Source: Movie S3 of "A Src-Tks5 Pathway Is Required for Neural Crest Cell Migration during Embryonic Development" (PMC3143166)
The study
The authors lower Tks5 in zebrafish embryos with morpholinos, add back mouse Tks5 RNA (normal or lacking the Src phosphorylation sites), and examine neural crest cells and the tissues they form.

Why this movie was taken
It is the add-back condition in a set of four time-lapses (control morpholino, Tks5 morpholino, and Tks5 morpholino with either mouse RNA). This embryo was co-injected at the one-cell stage with Tks5 morpholino and RNA for myc-tagged normal mouse Tks5, which the morpholino is not expected to bind. It is a Tg(sox10:RFP) embryo, in which RFP labels neural crest cells before and after they migrate; here the signal is shown in greyscale. Live trunk region at 30 hours post fertilization, one panel, Z-projected laser confocal images, one frame every 10 min for 1.5 h (10 frames). Scale bar 30 µm. No clock or orientation labels are printed.

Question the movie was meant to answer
How do the labelled neural crest cells behave over time, in position, movement and shape, when mouse Tks5 is supplied together with the Tks5 morpholino?

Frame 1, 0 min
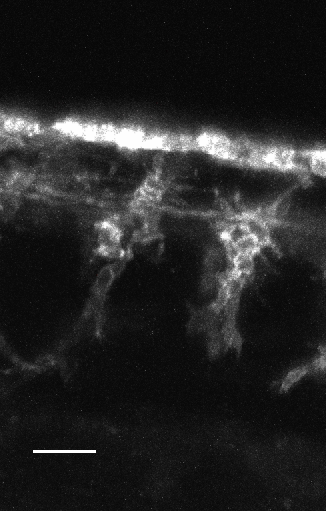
Trunk neural crest cells arise along the dorsal neural tube, lose their epithelial attachments and crawl ventrally in segmental streams, typically one per somite. They later form neurons, glia and pigment cells. In other cell types, Tks5 is a Src-phosphorylated scaffold that assembles actin-rich podosomes and invadopodia, protrusions that also concentrate matrix-degrading proteases. This embryo's own Tks5 is targeted by morpholino while normal mouse Tks5 is supplied, so the question is whether its crest cells can still extend protrusions, advance and keep their shape. One frame cannot show that, and the judgement needs the companion movies.

At the start, many crest cells have already left the dorsal midline. The continuous band of strong sox10:RFP signal, which I take as dorsal, probably holds crest cells still at or near the neural tube. Below it, two streams about 55 µm apart, roughly a somite's spacing, reach some 95 and 110 µm ventrally, and an elongated cell at a similar depth belongs to a third, mostly out of view. The better-resolved stream is a chain of closely apposed cells, their outlines ringing darker interiors that are probably nuclei. Its upper cells bear spiky, filopodia-like processes and its ventral end splays into ragged tips, the form expected of motile cells. The other stream is thinner and more elongated. A long, fine line runs along the body axis past both streams; similar lines cross the trunk in the control and morpholino-only embryos, so it is more likely a neurite, or glia along one, than a link between these crest cells.

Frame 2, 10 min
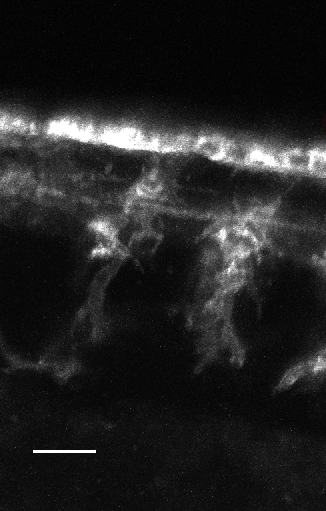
The crest cells are actively remodelling their leading edges, so those supplied with mouse Tks5 can still build and withdraw protrusions. In the better-resolved stream, the ragged ventral end has opened into two diverging prongs whose tips lie roughly 5 µm further ventral. The dorsal band shows mainly a slight shift along the body axis, so drift of the embryo does not readily explain this ventral gain. Probably actin polymerization is pushing the tips forward; whether the cell bodies follow is not yet clear.

Higher in this stream, several of the dorsal spikes have shortened or gone, while a fine process now trails ventrally along its flank. In the neighbouring stream, a short new process projects from the junction below the upper cells. This turnover resembles filopodial probing of the surroundings. The ringed cell in that stream has lost its clear outline, which may only be a change in depth. The stream pattern itself holds.

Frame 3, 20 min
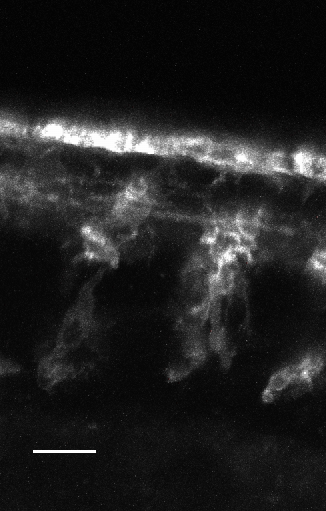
The crest cells are still exploring and advancing, but unevenly. The whole trunk has drifted about 5 µm along its axis; allowing for that, one prong of the better-resolved stream has extended roughly 10 µm, more along the axis than ventrally, while its partner has barely moved. The cleft between them has deepened, so two leading cells or lobes may be separating. The fine flank process has also lengthened ventrally.

In the neighbouring stream, the distal end has thickened into a rounded, ragged foot, while its ventral limit gains only about 2 µm. A dark centre is now enclosed just above it. This could be a nucleus, but it lies where the stream already forked into two branches, so it is more likely the space between those branches closing over; it is not good evidence that a cell body has advanced. The long lateral process from this tip toward the next stream has broken up or withdrawn. Zebrafish trunk crest protrusions are reported to collapse on contact with one another (PMC4893160), which could explain that, but contact itself is unproven.

Higher up, the arched processes and short junctional spike have largely gone, supporting rapid protrusion turnover.

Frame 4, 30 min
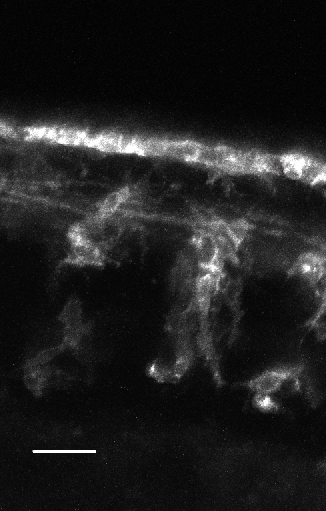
The crest cells keep reshaping, and one chain appears to come apart. In the thinner stream, the narrow link between the upper cells and the leading cell is no longer visible, leaving a clear gap. The upper group ends in a flattened ventral edge with fine side processes. The leading cell is now bent and narrow-waisted, its tip hardly further ventral once drift of roughly 5–6 µm is allowed for. Probably the connecting process withdrew or thinned, though a focal shift could hide it. The dark centre seen within its branches at 20 min is no longer distinct, which again speaks against reading it as an advancing nucleus.

In the better-resolved stream, the prongs trade roles: the previously quiet one tapers to a point about 7 µm further ventral, while its partner's tip curls slightly dorsally. In the stream beyond, a ringed cell body lies at the ventral limit; a rounded lobe buds below it and a fine process reaches toward the pointed prong, without proven contact. Protrusive activity therefore persists, with little collective ventral progress.

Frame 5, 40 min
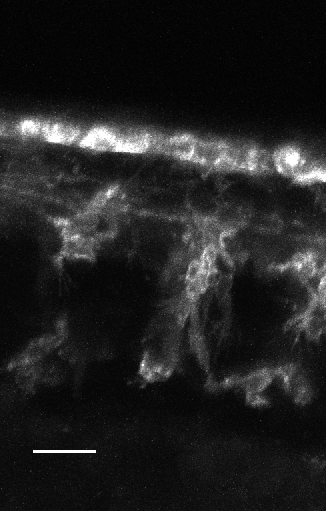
The crest cells stay protrusive, and the broken chain now pulls further apart. In the thinner stream, the leading cell's dorsal tail has shortened by about 10 µm while its ventral limit hardly moves, widening the gap to the upper cells. This looks like a trailing process retracting, which slightly strengthens separation over a focal shift. The upper group's flattened edge sends fine, filopodia-like processes into the gap, and a dark, probably nuclear centre appears within the group.

In the better-resolved stream, the curled prong becomes a broad, ragged lobe, while the pointed prong gains about 4 µm ventrally, though its tip is now hard to separate from its neighbour's. The ringed cell of the stream beyond has extended along the axis: its lateral process is thicker and now abuts or overlaps the pointed prong's tip, while its ringed, probably nucleus-bearing body stays in place. Contact remains unproven in projection, but later withdrawal there would favour contact inhibition. Behind that body a second ventral lobe, faint before, becomes distinct and may be another cell. Higher in that stream, a rounded cell has spread and put out several processes. After about 4 µm of drift is allowed for, shape changes outpace ventral migration.

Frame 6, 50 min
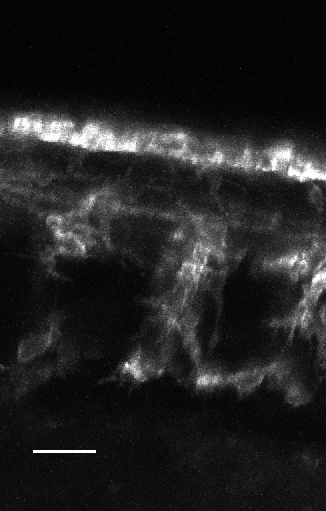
The crest cells now reshape mainly along the body axis, with little ventral advance. The pointed prong of the better-resolved stream still meets the neighbouring cell's lateral process, and their meeting place is broader and brighter. This weakens my contact-inhibition idea, at least over 10 min. The cells may be adhering or sliding over one another, although projected overlap could also brighten RFP there. The neighbouring cell's first ventral lobe has shortened by roughly 4–5 µm.

On the stream's other side, the ragged lobe has moved about 5 µm along the axis, away from the pointed prong, after allowing for about 4 µm of drift. It sends a tapered process further that way, probably a new actin-driven protrusion. Higher up, a lateral process points into the inter-stream space, while the flank process remains extended.

In the thinner stream, the gap persists without clear widening. The leading cell has a distinct oval outline around a dark, probably nuclear centre, but no ventral gain.

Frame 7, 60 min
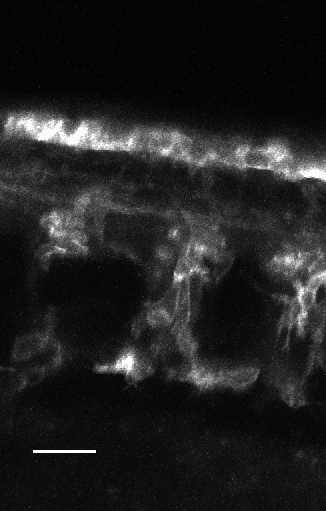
A crest cell appears to be changing streams. The bridge has parted, leaving a dark gap, but the break lies behind the neighbouring cell's body rather than at the contact: the segment left with the pointed prong ends in the same blunt, curved margin, at the same place, as the ringed body seen there since 30 min. The arch that tied this body to its own stream has gone, and only the separate ventral lobe stays behind. The cell has therefore probably let go at its rear while holding on at its front, the usual order when a mesenchymal cell moves into a space it has first probed. This is not the withdrawal from a contact tip that contact inhibition predicts. Projection cannot exclude that the segment belongs partly to the prong's own cell.

On the other side, the ragged lobe has become compact and brighter, and its tapered process is now blunter, with no clear axial gain after about 2 µm of drift. Higher up, a rounded, ring-outlined cell appears where a side spike projected, perhaps by rounding or entering the imaged depth, while the long flank process is gone.

The upper group of the thinner stream has largely lost its fine processes into the gap, and its leading cell has broadened without advancing. Ventral limits hold.

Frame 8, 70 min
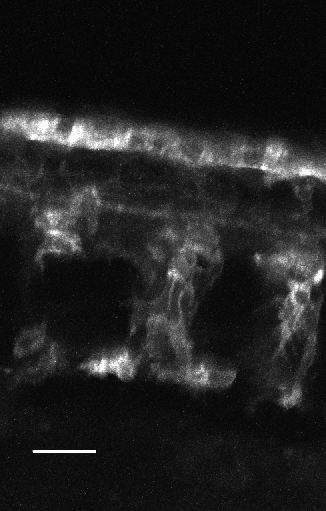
The crest cell that left the neighbouring stream is now moving onto the pronged stream. Its free rear margin has advanced about 8–9 µm along the axis after roughly 2–3 µm of drift, still blunt and curved, and the RFP is concentrated where it overlaps the prong, so the gap behind it is much wider. A rear that follows at nearly 1 µm/min toward the contact is better explained by translocation of the cell than by repulsion; a process of the prong's own cell being drawn in would look similar, but would not account for the ringed body that lay here earlier. The lobe left behind in the neighbouring stream has brightened and stays in place.

On the other side, the ragged lobe's cell also appears to be translocating, in the same axial direction: its tip is about 4 µm farther along the axis, its rear follows by a similar distance, and strong RFP fills the formerly narrow process, leaving only a faint link to the stream. Cell bodies can therefore follow their protrusions here.

The ring-outlined cell has become a broad arch, probably by spreading or a depth change. Ventral limits still hold; movement remains mostly axial.

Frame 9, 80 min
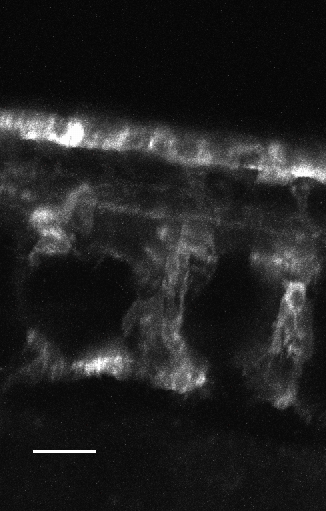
The incoming crest cell has gathered itself against the pronged stream. After 2–3 µm of drift, its rear margin has moved about another 10 µm along the axis, and the segment has shortened into a compact, ragged foot whose lower margin lies about 3 µm further ventral. Shortening continued for 20 minutes after the rear came free, whereas passive elastic recoil would normally finish within seconds to minutes, so active actomyosin contraction of the rear is the likely drive. The foot is much broader than the thin prong that stood here at 30 min, as expected if a second cell has joined it, although the two cannot be told apart in projection. Higher up, the curved strand in this stream has straightened, perhaps under tension.

On the other side, the translocating cell gains almost nothing beyond drift, so its advance was a brief step. Faint RFP now joins it to the thinner stream's leading cell, which has lost its oval outline and slants toward it; they may be touching or merely overlapping in projection. The gap to that stream's upper group persists. In the stream beyond, the bright spot beside the ringed cell has vanished, but the ventral limit is unchanged.

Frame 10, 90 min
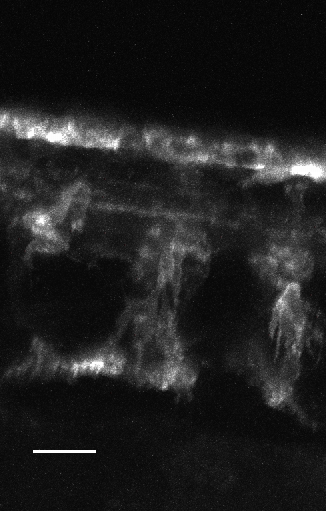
The incoming crest cell has nearly stopped beside the pronged stream, and the foot is probing again: after 2–3 µm of axial drift its rear margin has moved only about 4 µm more, and short, filopodia-like spikes now project ventrally from it. Its crossing was therefore a limited episode of translocation followed by renewed protrusion, in keeping with the stop-and-go movement described for zebrafish trunk crest (PMC4893160).

In the stream beyond, the ringed cell has lost its dark, probably nuclear centre and become a pointed cap with slender, finger-like processes running ventrally. This is probably elongation along the stream, though a depth change could contribute. The fine process at that stream's ventral end now extends about 5 µm further.

The translocating cell on the other side and the thinner stream's leading cell now form a nearly continuous RFP band, making contact more likely, while an oblique strand reaches toward it from its own stream. The gap to the upper group persists.

Over 90 min, crest cells given mouse Tks5 stayed highly protrusive. The better-resolved stream deepened by roughly 16 µm in the first 40 min; after that, movement was mostly axial and included cell bodies. Whether this is rescue requires the companion movies.

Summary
Trunk neural crest cells leave the dorsal neural tube and crawl ventrally in segmental streams, probably driven by actin-based protrusions. At 0 min, streams supplied with mouse Tks5 already reach about 95–110 µm below the dorsal band. By 10–20 min, the better-resolved stream's ragged end splits into two prongs and extends; its ventral limit deepens by roughly 16 µm by 40 min, about 10 µm of it by 20 min, and changes little afterwards. From 30 min, the thinner stream's leading cell is separated from its upper group by a gap that persists to the end. At 40–50 min, a cell of the stream beyond reaches the pointed prong. By 60 min that cell appears to have let go of its own stream, and its rear then advances some 20 µm by 80 min until it lies compact against the pronged stream. On the other side, one cell steps along the axis at 70 min, and by 90 min it forms a nearly continuous band with the thinner stream's leading cell.

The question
The labelled cells remain protrusive and motile: they extend and retract processes, change shape and keep recognisable segmental streams. Ventral advance is early and uneven (0–40 min), followed by axial spreading and translocation at a shared depth (40–90 min). Cell-body movement is seen most clearly in the cell that crosses between streams and in the short step at 70 min; many other changes could be protrusion alone or shifts in depth.

The companion movies give the comparison. In the control embryo, streams reach a similar depth, about 115–130 µm, with long processes and cells stretched along the axis at their ventral end. In the morpholino-only embryo, streams start about 50–85 µm deep with short processes; one advances to about 100 µm and the others barely move. With the Src-site mutant RNA, tips stay near 55–75 µm. The embryo given normal mouse Tks5 thus looks much closer to the control, which fits rescue. Most of the difference is already present at the first frame, however, so it reflects migration before filming, and one embryo per condition cannot exclude differences in stage or trunk level.

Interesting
1. *A shared ventral limit.* From 50 to 90 min, cells of adjacent streams spread axially at similar depths, and control crest does the same, so this is probably normal arrival at a permissive surface or a barrier, perhaps near the dorsal aorta. The pattern is fairly clear, the cause a guess. Vessel and laminin labels, with longer imaging, would test it.

2. *A crest cell that seems to change streams.* One cell reaches across, stays in contact for at least 20 min, detaches at its rear and moves toward its partner. Zebrafish trunk crest protrusions are reported to collapse on contact (PMC4893160), so contact here had a different outcome. Confidence is moderate: the cell's outline carries over at the break, but cell borders overlap in projection. Photoconverting that cell and tracking its nucleus would test it.

3. *A stable longitudinal strand.* A fine line runs along the axis past the streams and stays traceable throughout while crest protrusions turn over. Similar lines occur in the control and morpholino-only embryos, so it probably does not depend on Tks5 and is more likely a neurite, or glia along one, than a crest connection. An axonal reporter would test it.

